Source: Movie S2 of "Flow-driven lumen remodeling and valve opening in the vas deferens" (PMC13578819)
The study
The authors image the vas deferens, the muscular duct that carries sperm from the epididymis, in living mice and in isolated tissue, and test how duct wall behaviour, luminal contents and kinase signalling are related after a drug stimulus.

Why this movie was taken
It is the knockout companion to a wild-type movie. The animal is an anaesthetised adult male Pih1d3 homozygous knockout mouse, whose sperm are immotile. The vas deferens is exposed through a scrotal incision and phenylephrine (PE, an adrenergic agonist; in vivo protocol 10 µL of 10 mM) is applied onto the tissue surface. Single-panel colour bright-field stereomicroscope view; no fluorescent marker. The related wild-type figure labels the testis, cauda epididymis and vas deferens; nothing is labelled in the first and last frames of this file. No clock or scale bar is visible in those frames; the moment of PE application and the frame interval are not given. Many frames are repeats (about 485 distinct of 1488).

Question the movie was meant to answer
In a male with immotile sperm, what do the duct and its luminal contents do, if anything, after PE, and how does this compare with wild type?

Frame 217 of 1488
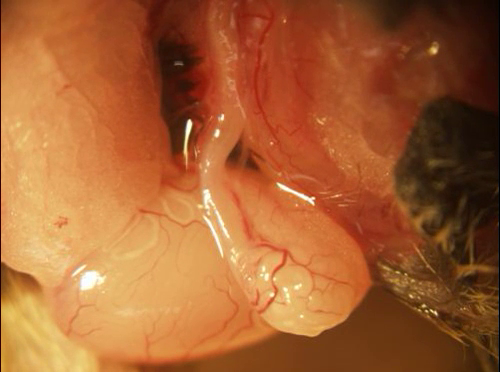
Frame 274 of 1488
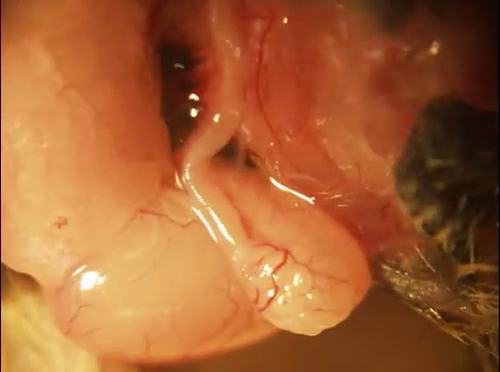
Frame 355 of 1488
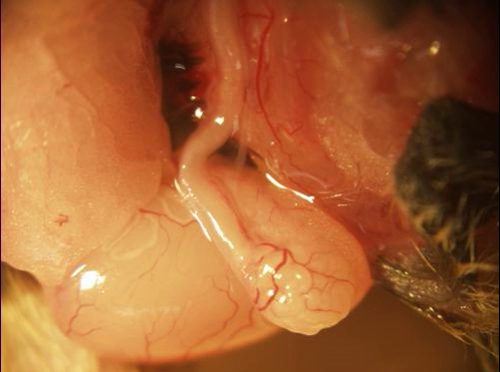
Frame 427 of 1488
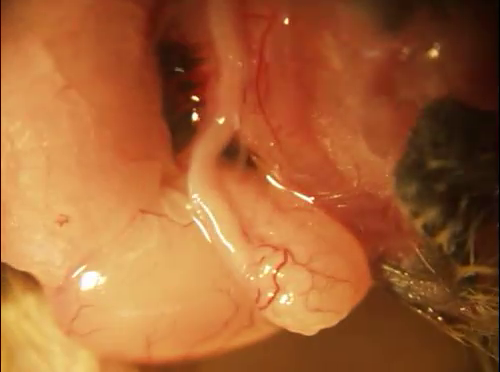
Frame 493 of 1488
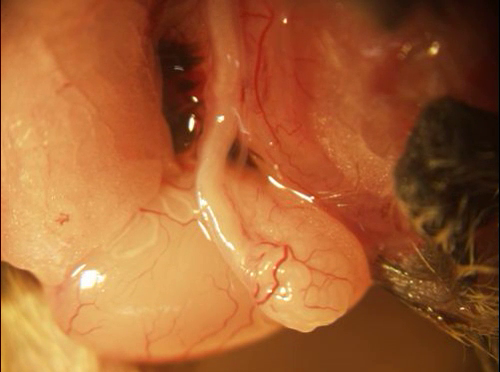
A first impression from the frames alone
Filling from the cauda side seems to begin while the duct is relaxing and pausing, before the second shortening. Seen: no pale front moves along the duct during the fast shortening. The limb near the cauda turns milky as the duct folds again and pauses (about 274-355), and the edge enters the segment in front of the dark gap by about 427-493. Inference: longitudinal shortening does not itself appear to drive the contents. Candidates are pressure from the cauda, circular muscle acting later, or lower resistance or slight suction as the longitudinal muscle lets go. Filling could then stretch or stiffen the tube and help produce the second straightening, so cause and effect may run opposite to the obvious order. Limits: the testis lies behind the first limb, there is no sperm marker, and brightness drifts.

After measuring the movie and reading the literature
Sperm duct pales before its second shortening
In one mutant mouse with immotile sperm, the sperm duct snaps short after an adrenaline-like drug, partly lets go, then shortens again; the part nearest the epididymis turns paler during the letting-go, but the pale contents travel farther along the duct mainly during the second, slower shortening.

What cannot be tested comes first: these movies hold no lumen dye, pressure, diameter or ligation record, so what drives the contents is inference. The animals are one knockout and one wild type in vivo, with isolated tissue from each genotype.

In the knockout the vas deferens shortens fast after phenylephrine, partly lets go, then shortens again slowly: 154 px at frame 184, 174 px at 325, 154 px at 592 (automatic check). Nothing pale advances in the fast phase. The limb near the cauda then pales: with drift of neighbouring tissue subtracted, 5 of 9 positions start during re-lengthening (frames 202-247), 1 in the pause (346) and 3 in the second shortening (406-439). The first reader's sequence is therefore there.

Calling the early paling 'filling' is weaker. Compared with the same spot before the drug and corrected for about 0.04 of drift, the excess is only about 0 to 0.05 at frames 274-325, then 0.06-0.10 at frames 355-427. Part of it may be contents hidden by the contracted wall becoming visible again. How much the front moves in each phase depends on the threshold: the palest level moves most during relaxation, the lower levels mostly during the second shortening.

Wild type in vivo is similar but not cleaner. The fold is deepest at 15.3-17.7 s. At x=240-330 the rise starts before that at 4 of 10 positions, during it at 4, after it at 2; all 11 positions farther out start at 22 s or later. Positions right beside the cauda rise late, which does not suit a simple front. Isolated wild-type tissue re-lengthens (592 to 619 px, 4.5-8.4 s) before outflow at 16-17 s; isolated knockout tissue does so by eye.

So the reader's interpretation is partly supported. The fast shortening moves no front outward, but distal travel coincides with the second shortening, so shortening cannot be dismissed. The idea that filling causes the second straightening fits poorly: the far bend in the wild type straightens without becoming pale, though clear fluid ahead of the front is possible.

The plainest account is a twitch followed by tonic contraction, known for phenylephrine in mouse vas (PMC9546997). The source paper already reports the lag of about 10 s, the equivalent knockout pattern, progressive shortening with efflux, and biphasic behaviour. What remains is the re-lengthening and its timing; the main-figure kymographs, which could not be opened, may already show it. A modest refinement.

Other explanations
1. Optical unmasking: contracted wall hides contents, which show again on relaxation. About 30% as main cause of the early rise. For: dip during the twitch; near-baseline values at f298-325 after drift correction. Against: f274 and f355 exceed baseline, and the edge then enters duct that was dark.
2. Filling causes the second straightening (reader's reversed order): about 7%. Against: in S1 the bow at x~520 re-straightens from about 17 to 34 s while x=360-440 has not reached 25% before 30 s, except x=420 (22.7 s, irregular trace), and x=520 never pales by 61 s. One animal; clear fluid pushed ahead is not excluded.
3. Blanching/drift: about 0.04 of the early rise; not the moving edge, since duct ahead stays dark.
4. Suction by relaxing duct: about 5%; not separable from cauda pressure.
5. Early dip = the paper's retrograde flow within 3 s: about 25% as a contributor; not separable from wall thickening.

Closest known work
Nearest: PMC13578819 (source; opened): same movies, the lag before visible transport, twitch-tonic behaviour, efflux during progressive shortening. Left as new: the partial re-lengthening in between and the paleness timed against it.
PMC9546997 (opened, passages): mouse vas ex vivo, PE gives a fast then maintained contraction; no luminal contents.
PMC3749770 (opened, passages): review of phasic/tonic contraction and longitudinal-circular coordination; no filling against length.
PMC10703907 (opened, passages): mouse small intestine, pressure and volume follow diameter rather than longitudinal movement; different organ.
PMC11377391 (abstract only): nerve-evoked biphasic contraction in murine vas.

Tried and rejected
Earlier draft said S4 was untestable because handled; the grid in a check shows retraction and re-extension by eye, though curling is not excluded, so no length is given. Absolute seconds for S2: no clock; frame interval only guessed from breathing-like jumps. Gap-edge track after about f650 fails. The 0.94 front after f600 and 0.92 front after about f616 are lost because near-cauda paleness falls. The 0.90 duct-fraction site has a low-amplitude, different course (25% at f334) and did not follow the front. S3 span after 15 s is corrupted by a glare spot and image cutoff. S8 exposure/blur jumps prevent comparison. S1 times at single positions are uneven because wall texture moves through the sampling line.

